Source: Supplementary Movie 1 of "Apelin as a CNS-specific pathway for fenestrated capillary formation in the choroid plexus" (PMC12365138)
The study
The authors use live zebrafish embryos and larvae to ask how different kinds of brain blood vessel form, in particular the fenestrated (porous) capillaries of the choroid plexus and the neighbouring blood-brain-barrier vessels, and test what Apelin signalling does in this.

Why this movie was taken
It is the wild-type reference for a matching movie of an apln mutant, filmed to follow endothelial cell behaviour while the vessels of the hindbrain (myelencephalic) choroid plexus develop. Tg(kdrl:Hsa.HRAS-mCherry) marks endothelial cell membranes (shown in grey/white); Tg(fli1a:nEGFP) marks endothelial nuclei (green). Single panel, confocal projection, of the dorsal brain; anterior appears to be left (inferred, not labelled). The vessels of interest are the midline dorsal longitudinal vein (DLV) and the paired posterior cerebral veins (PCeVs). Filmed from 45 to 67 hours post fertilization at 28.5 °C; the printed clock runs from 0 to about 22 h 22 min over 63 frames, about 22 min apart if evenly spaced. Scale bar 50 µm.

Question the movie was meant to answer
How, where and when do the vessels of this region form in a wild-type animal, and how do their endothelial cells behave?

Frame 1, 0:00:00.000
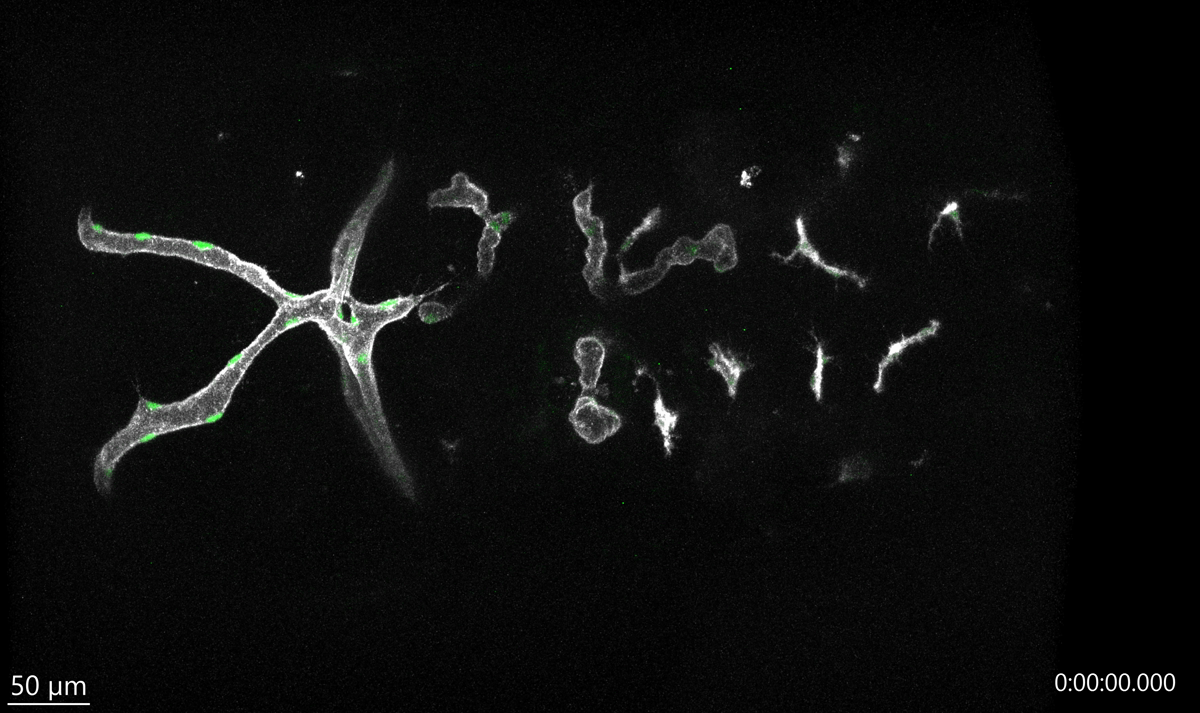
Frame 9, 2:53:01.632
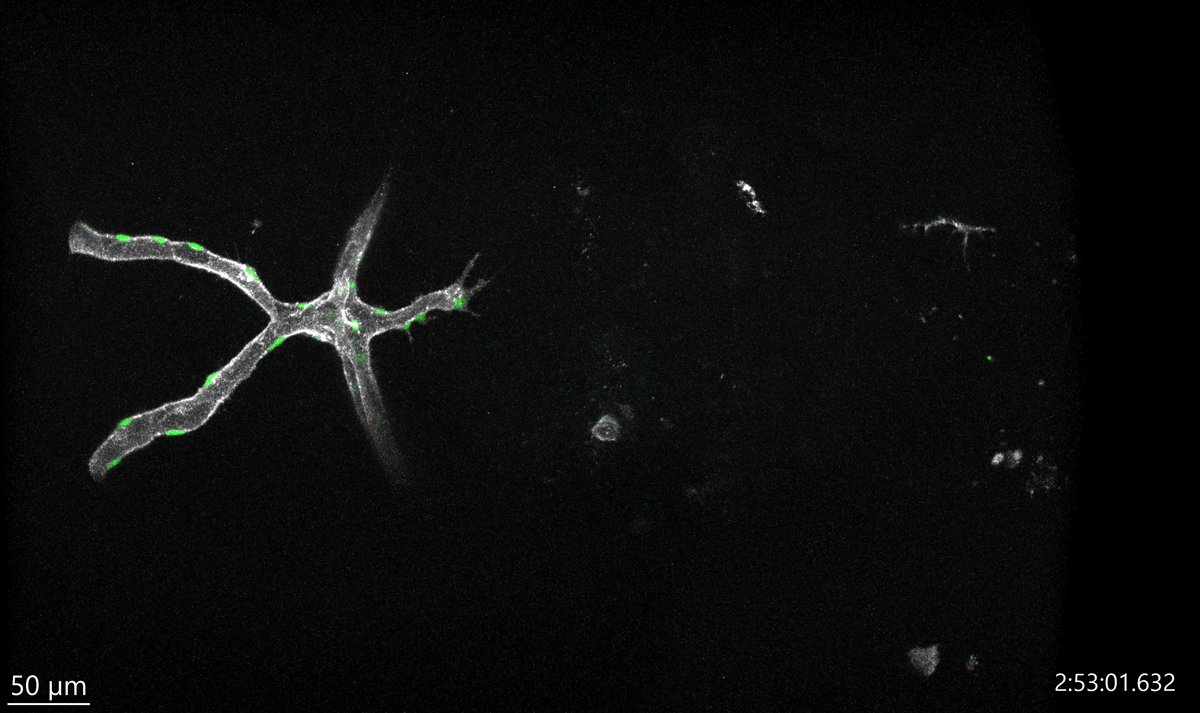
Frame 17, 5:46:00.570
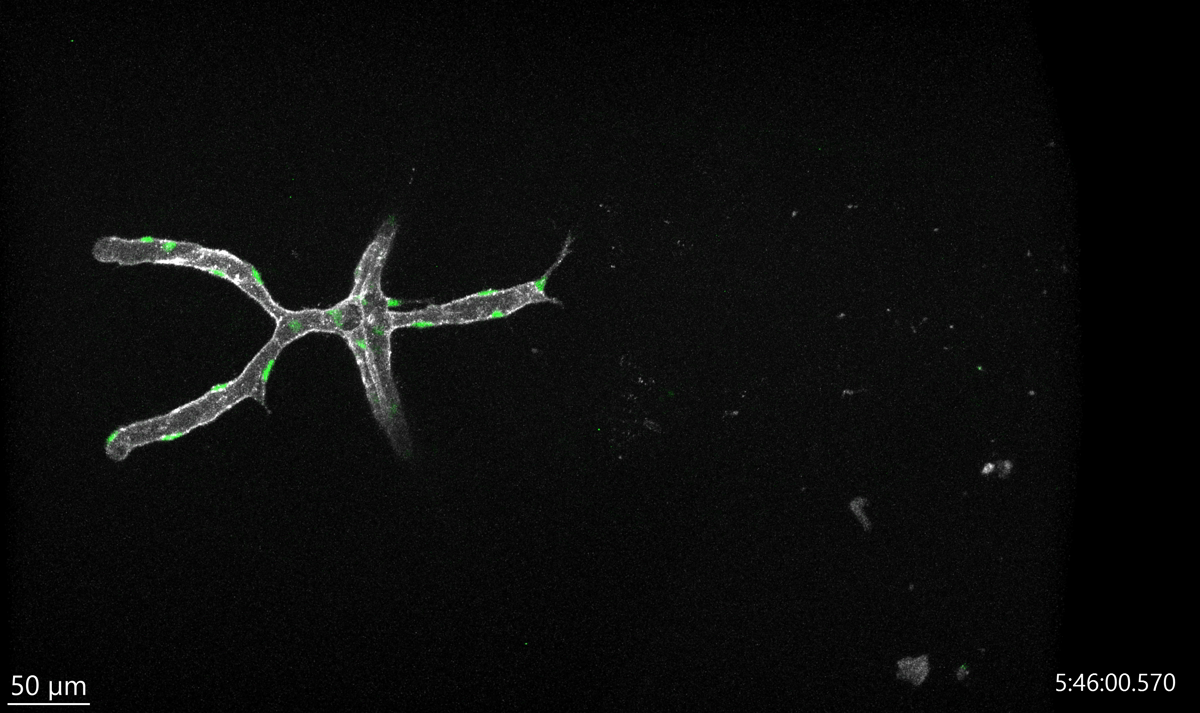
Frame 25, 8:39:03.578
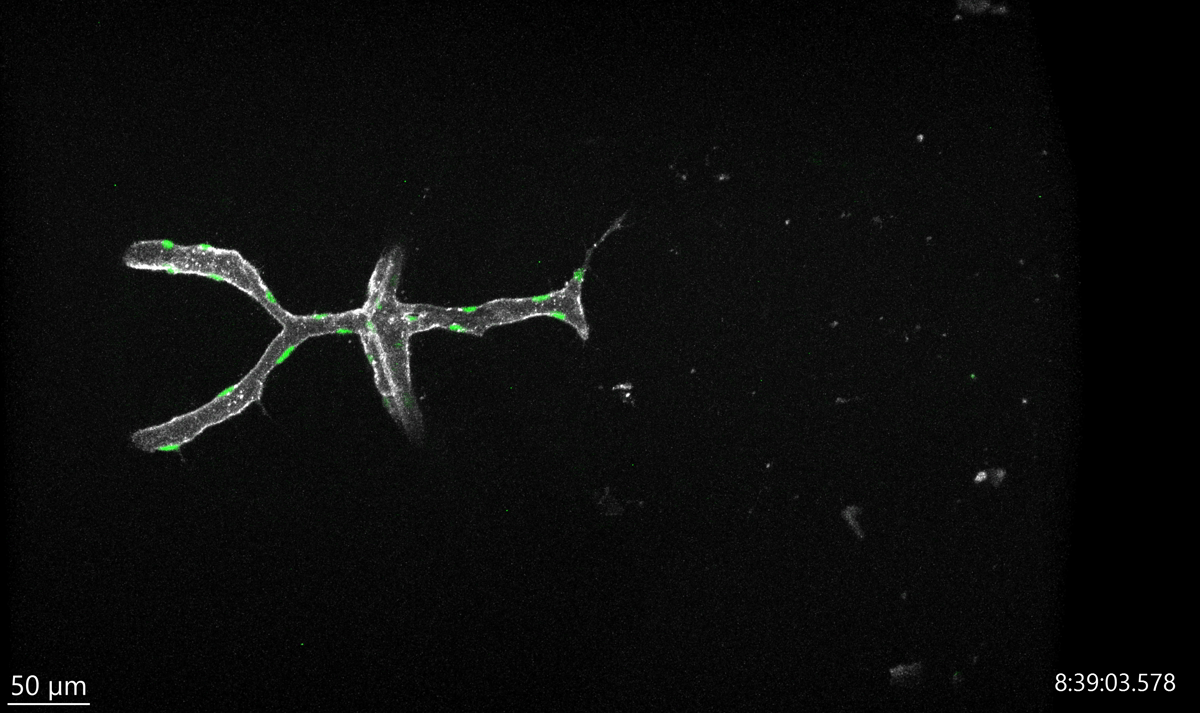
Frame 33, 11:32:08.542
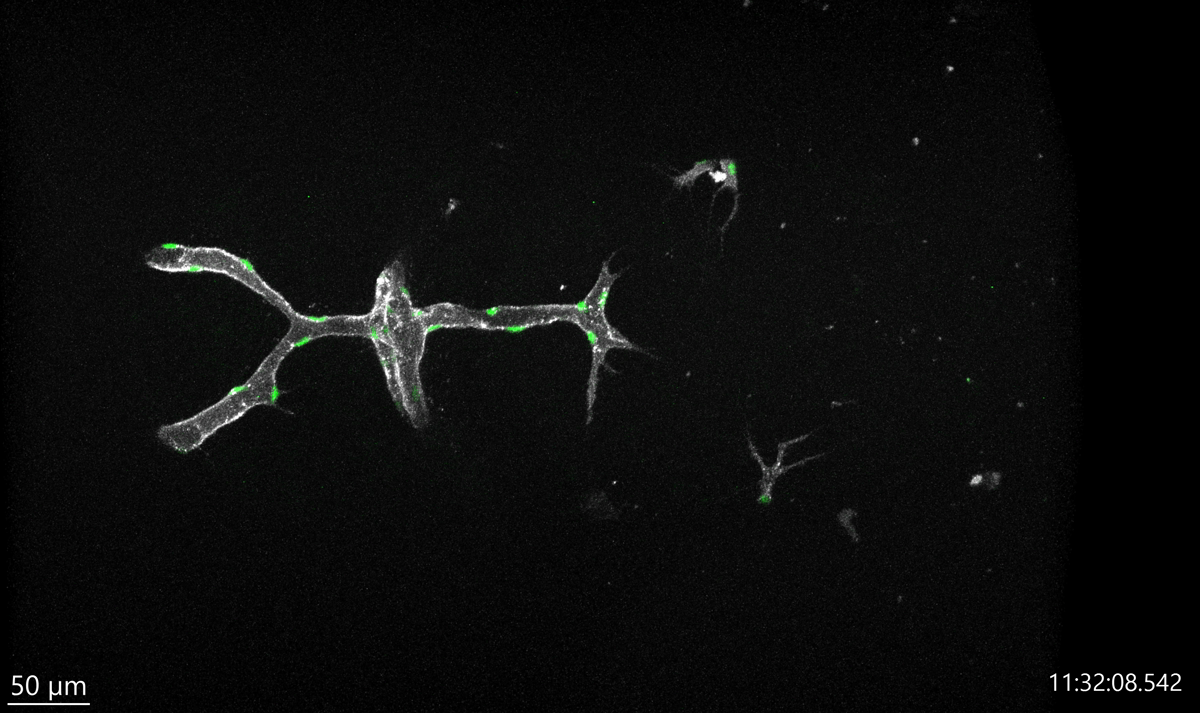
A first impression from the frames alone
Small openings between neighbouring endothelial strands form at four sites, and each ends as one vessel. Seen: a gap in the hub closes by about 5:24. A slit between an accessory sprout and the DLV stalk closes by about 10:27. A ring at the DLV fork is about 30 µm wide near 13 h, rounds up, and is lost by 17:40. A doubled stretch of the cross-link resolves to one tube by 21:39. Established: anastomosis and pruning can both make and remove loops. Inference: these cells may build vessels by making paired strands and then merging them, a repeated loop-and-merge step beyond simple tip-led extension. The sites may not share a mechanism. The hub gap could be the space between two apposed vessels. A deeper tube hides the last step at the fork. At the cross-link one strand thins to a filament, which suggests pruning.

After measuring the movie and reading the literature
Two vessel gaps close, probably by merging branches
In one zebrafish embryo, two of seven small or large gaps followed beside a growing brain vein shrink or fill as if the branches around them merge, a known way for vessels to simplify, while the others are unreadable, close in another or unknown way, or stay open.

The tests that would settle this, junction and lumen markers, depth data, a dye, and more embryos, cannot be run on these files. What follows is what one projected movie of one embryo shows.

The claim was that four small openings form between neighbouring strands and each ends as one vessel. I followed seven openings. Two of seven look like merging.

At the end of the dorsal longitudinal vein, branches of the same sprout tip meet through filaments at about 13 h. They enclose a ring of 529 µm2, 29 by 23 µm. It rounds up and falls to 155 µm2 by frame 47, with a stall at frames 43-46. All eight measured wall directions end as wide as or wider than they began, which favours merging. Against it, the upper-left wall halved and dimmed at frames 41-46 before recovering. A second tube crosses at frames 49-52, so closure is complete only by frame 53, and the last step is hidden.

At the vein's base a sprout touches the stalk at frame 18 and leaves a slit about 21 µm long. It fills from its far end and is nearly gone by frames 26-29.

The other five do not support the rule. The hub opening is clear only in frames 1-2, pits recur, and tubes cross in depth; the mutant hub and Movie 3 show round outlines there too. The main cross-link is one strand that widens, and beside the other link the second side is a filament. A hole in the advancing sheet and a filament loop last two to three frames. The large loop stays open, as do rings in sibling panels at 72, 96 and 120 hpf.

That membranes or lumens fuse is inferred; squeezing by widening tubes or a hidden pruning step remain possible. The mutant lacks these vessels, so it is no test.

The paper describes sprouting, bifurcation and anastomosis, not the ring. Stills in Fig. 2f, apparently of this embryo, show openings without comment. In the review file the authors call this intersection highly dynamic and constantly remodelling.

The biology is known. In the zebrafish subintestinal vein, 14 of 74 loops made by sprout fusion closed by 'collateral fusion', 50 were pruned and 10 stayed. Chick 'coalescent angiogenesis' is related. This movie adds one clear ring and one slit in a brain vein: a new case of a known kind.

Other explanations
1. Pruning (one arm thins and detaches). Fork: partly for, as the upper-left wall thinned and dimmed at frames 41-46; against, as it recovered and no arm was seen to break; p about 0.15. Cross-link: for, since one side is a filament that looks partly detached at frames 56-57; filament withdrawal or absorption p about 0.7.

2. Depth overlap. Fork: against for most of its life, since formation is watched and walls are continuous; for the last step, an overlying tube is present; p about 0.1 for the ring as a whole, but the final closure could be partly hidden, not closed, until frame 53. Hub: for, as round outlines also occur at the mutant hub and in Movie 3; p about 0.6.

3. Squeezing by widening of the surrounding tubes without junction exchange. Fork: compatible with wider walls and not separable here; p about 0.15. It could also drive collateral fusion.

4. Choosing by eye the openings that closed. For, against the general claim: the large loop stays open and sibling panels at 72, 96 and 120 hpf keep a ring.

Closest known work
Nearest, PMC4401649 (opened by word search): zebrafish subintestinal vein plexus. Sprouts of one vein fuse into loops; of 74 loops in 19 embryos 50 were removed by regression, 14 (about 20%) closed by 'collateral fusion' and 10 remained; without flow 13 of 36 closed that way. It is likened to reversed intussusception. Same: loop made by sprout fusion, then closed by merging, beside pruned and persisting loops. Left as new here: only the place, one clear example at the fork of a choroid plexus vein, without proof of fusion.

PMC8669669 (opened): 'coalescent angiogenesis' in chick membrane; tissue islands are eliminated as capillaries join. Differs: perfused mesh, other species.

PMC10706262 (opened): zebrafish caudal vein plexus; pillars from fused tiny sprouts, one third disappear; larger meshes mostly grow. Differs: mostly smaller structures, tail.

PMC3419171 (search abstract only): midbrain loops pruned by flow.

PMC7840183, PMC13078597 (opened by word search): development and venous origin of these same vessels; the passages found describe no loop closure.

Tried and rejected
Whole-frame hole detector: swamped after about frame 50 by false loops from deeper vessels, so not used for late counts; the tally of 7 is by eye. Hub intensity minimum: later values include background entering the box, so not used to date closure. High-threshold slit detection picks up lumen texture; the low threshold was used. The fork detector misses frame 37 at all thresholds and frames 38-39 at the higher one, where one side is faint, so formation is dated by eye. The mutant as a negative control: rejected, since the vessels are absent. My earlier statement that no measured fork wall thinned was wrong: the upper-left wall thinned and recovered.

